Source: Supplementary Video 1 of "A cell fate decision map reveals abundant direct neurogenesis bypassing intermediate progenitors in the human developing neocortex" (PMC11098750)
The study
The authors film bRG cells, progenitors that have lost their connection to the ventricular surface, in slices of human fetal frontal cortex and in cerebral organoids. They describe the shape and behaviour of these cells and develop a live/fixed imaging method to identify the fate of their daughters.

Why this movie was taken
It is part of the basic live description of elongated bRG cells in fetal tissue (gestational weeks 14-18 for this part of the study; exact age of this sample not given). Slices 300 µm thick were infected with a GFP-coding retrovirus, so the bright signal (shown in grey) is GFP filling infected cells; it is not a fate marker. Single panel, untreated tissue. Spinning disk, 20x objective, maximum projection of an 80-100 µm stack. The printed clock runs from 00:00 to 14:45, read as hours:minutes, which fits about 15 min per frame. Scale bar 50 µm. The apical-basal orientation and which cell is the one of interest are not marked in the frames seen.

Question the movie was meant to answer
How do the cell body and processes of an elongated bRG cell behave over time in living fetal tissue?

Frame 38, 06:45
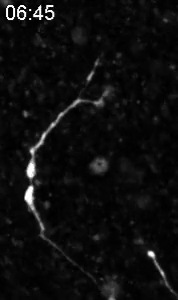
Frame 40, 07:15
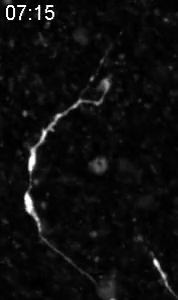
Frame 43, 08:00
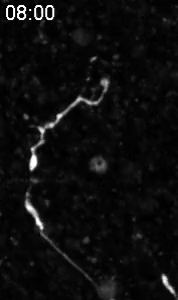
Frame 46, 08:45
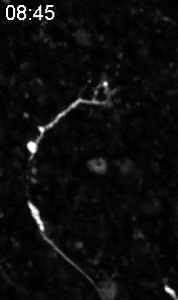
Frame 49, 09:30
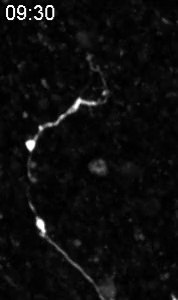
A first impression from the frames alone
The inherited fibre is replaced in relays, each new branch starting no farther out and finally much nearer the soma. Seen: the original distal segment fades after the side branch takes over (06:45-09:30). The side branch's extension fails by 10:45. A sprout then grows from a knot only about 40 µm from the soma, reaching about 100 µm as the older distal arm fades to a stub (12:45-14:45). The original span of well over 250 µm never returns, and the newest branch points across the mother's old course. Inference: inheriting the long fibre does not ensure keeping it. Limited cytoplasm or microtubules may force one branch to win, and the old guidance track may be lost. Consequences for fibre-guided migration could be large, but slice damage or phototoxicity might contribute.

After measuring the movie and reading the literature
Daughter cell loses inherited fibre, then sprouts again
In one filmed division of a human brain progenitor, the daughter that got the long fibre visibly recovered only part of it, and over nine hours swapped that remnant for new branches, the last one starting close to its cell body.

What is missing comes first: this is one cell in one movie, repeated in 0 of 5 other movies opened, most of which cannot show distal fibre. There is no z-stack, fate marker or light-dose control.

A dividing human basal radial glial cell hands its long basal fibre to its upper daughter. The first reader saw that fibre replaced in relays and not regained. The end state is confirmed in this cell; the timing and cause need correcting.

Before division the fibre runs at least 284-291 µm. It becomes beaded, and a side branch grows at a bend about 80 µm out. Between 05:30 and 05:45, as the cell divides, distal signal collapses from 10.9 to 1.2 while the segment just beyond the fork brightens from 12 to 36. So most of the visible fibre goes at mitosis. About 50 µm beyond the fork returns by 06:00 and then fades; faint beads farther out at 07:00-07:45 count against clean retraction. The side arm extends and fails by 10:45, leaving about 95-100 µm and a swelling in the stem. From 12:45 a sprout leaves a knot about 40 µm from the soma and reaches roughly 113 µm by hand-placed tips; the automatic tracer missed most of it. The old arm dims 92%, a static object 43%.

In 3 of 5 sibling movies (Videos 9, 10, 14) the near fibre also vanishes at mitosis and is visible again within about an hour; in Video 14, the one measured, within 45 min. Human radial glia are known to thin their fibres to near invisibility in M-phase and recover them, while neuroepithelial cells retract and regrow with sprouting. What differs here is the incomplete recovery and continued remodelling.

I favour mitotic emptying or withdrawal with partial recovery, then leading-process-like remodelling (about 55%). Breakage of a stressed fibre (25%) and an unseen thread (30%, overlapping) remain open. By eye, the lower daughter re-extends its own process within two hours, which argues against general growth failure, though the measured profile is weak. The daughter's fate is unknown: in the paper 47.6% of inheriting daughters of 82 asymmetric fetal divisions differentiate. Competition for cytoplasm and a lost guidance track are untested.

The paper uses this movie for somal translocation, with five frames ending soon after division, and scores inheritance against fate rather than later fibre length. This is a new case of known process turnover, worth a systematic count but no more.

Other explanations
1. Damage or phototoxicity: the stressed, beaded distal fibre breaks at mitosis. About 25%. For: beading from 04:45, static signal dims about threefold, other cells fragment in Video 14. Against: both daughters stay intact and the last sprout grows about 45 µm/h. No dose control.

2. Persisting thin thread or fibre leaving the projected stack. About 30%, overlapping with the best explanation. For: human RG fibres thin to near invisibility in M-phase and thicken again (PMC5290330); Video 14 refills; faint beads reappear on the old course at 07:00-07:45. Against: the far ROI stays at 0.2-3 after 05:45, against 9-13 before, and out-of-stack loss alone does not explain the near segment brightening.

3. The daughter is a differentiating neuron or IP with normal leading-process branching. About 40% as a fate statement, compatible with the best explanation. For: swelling, branch turnover, bipolar form; 47.6% of inheriting daughters of 82 asymmetric fetal divisions differentiate. Against: no marker; soma stationary after about 09:00.

4. Limited cytoplasm or microtubules forcing one winner. Untested; redistribution of signal from arm to stem is not evidence of competition.

5. Bleaching or focus only. Below 5% for the late loss: old arm -92%, static object -43%, while a new sprout appears by eye.

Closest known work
Nearest: PMC5290330 (opened), live human forebrain. NE cells (40/40) retract the basal process at mitosis and both daughters regrow with growth cones, sprouting and branching, often at a new position. RG-like cells (n=12) thin the fibre to near invisibility, then one daughter keeps it and it thickens along its whole length. Same: mitotic emptying or retraction, sprouting regrowth, new course. Differs: ventricular cells; full recovery in RG. Left as new: one bRG daughter with visible recovery of only part of the fibre, then stepwise replacement from two origins.

PMC7467727 (opened): human oRG fibres shorten and extra processes extend and retract after mTOR inhibition, not seen in vehicle-treated cells. Differs: drug-induced, not tied to inheritance.

PMC7642122 (opened): mouse interneurons remodel leading processes by growth-cone splitting and side branches, with swellings. Differs: cell type, not an inherited fibre.

PMC3911915 (abstract only): model of some neurites growing as others withdraw.

PMC11098750 (source, passages opened): regrowth by non-inheriting daughters.

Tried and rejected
Automatic geodesic tip tracing: breaks at beaded gaps before division and misses most of the faint sprout. Sprout ROI intensity: does not separate the sprout from earlier structures. Bleaching or focus as sole cause of the late loss. Drift. Lasting loss as a general feature of inheriting daughters: contradicted for the near fibre in Video 14, which refills; its outermost fixed-course bins fall again to 5-17 from 37:45, partly because the fibre shifts sideways, and read 24-41 at the end. Further searches gave no closer match from titles and abstracts.

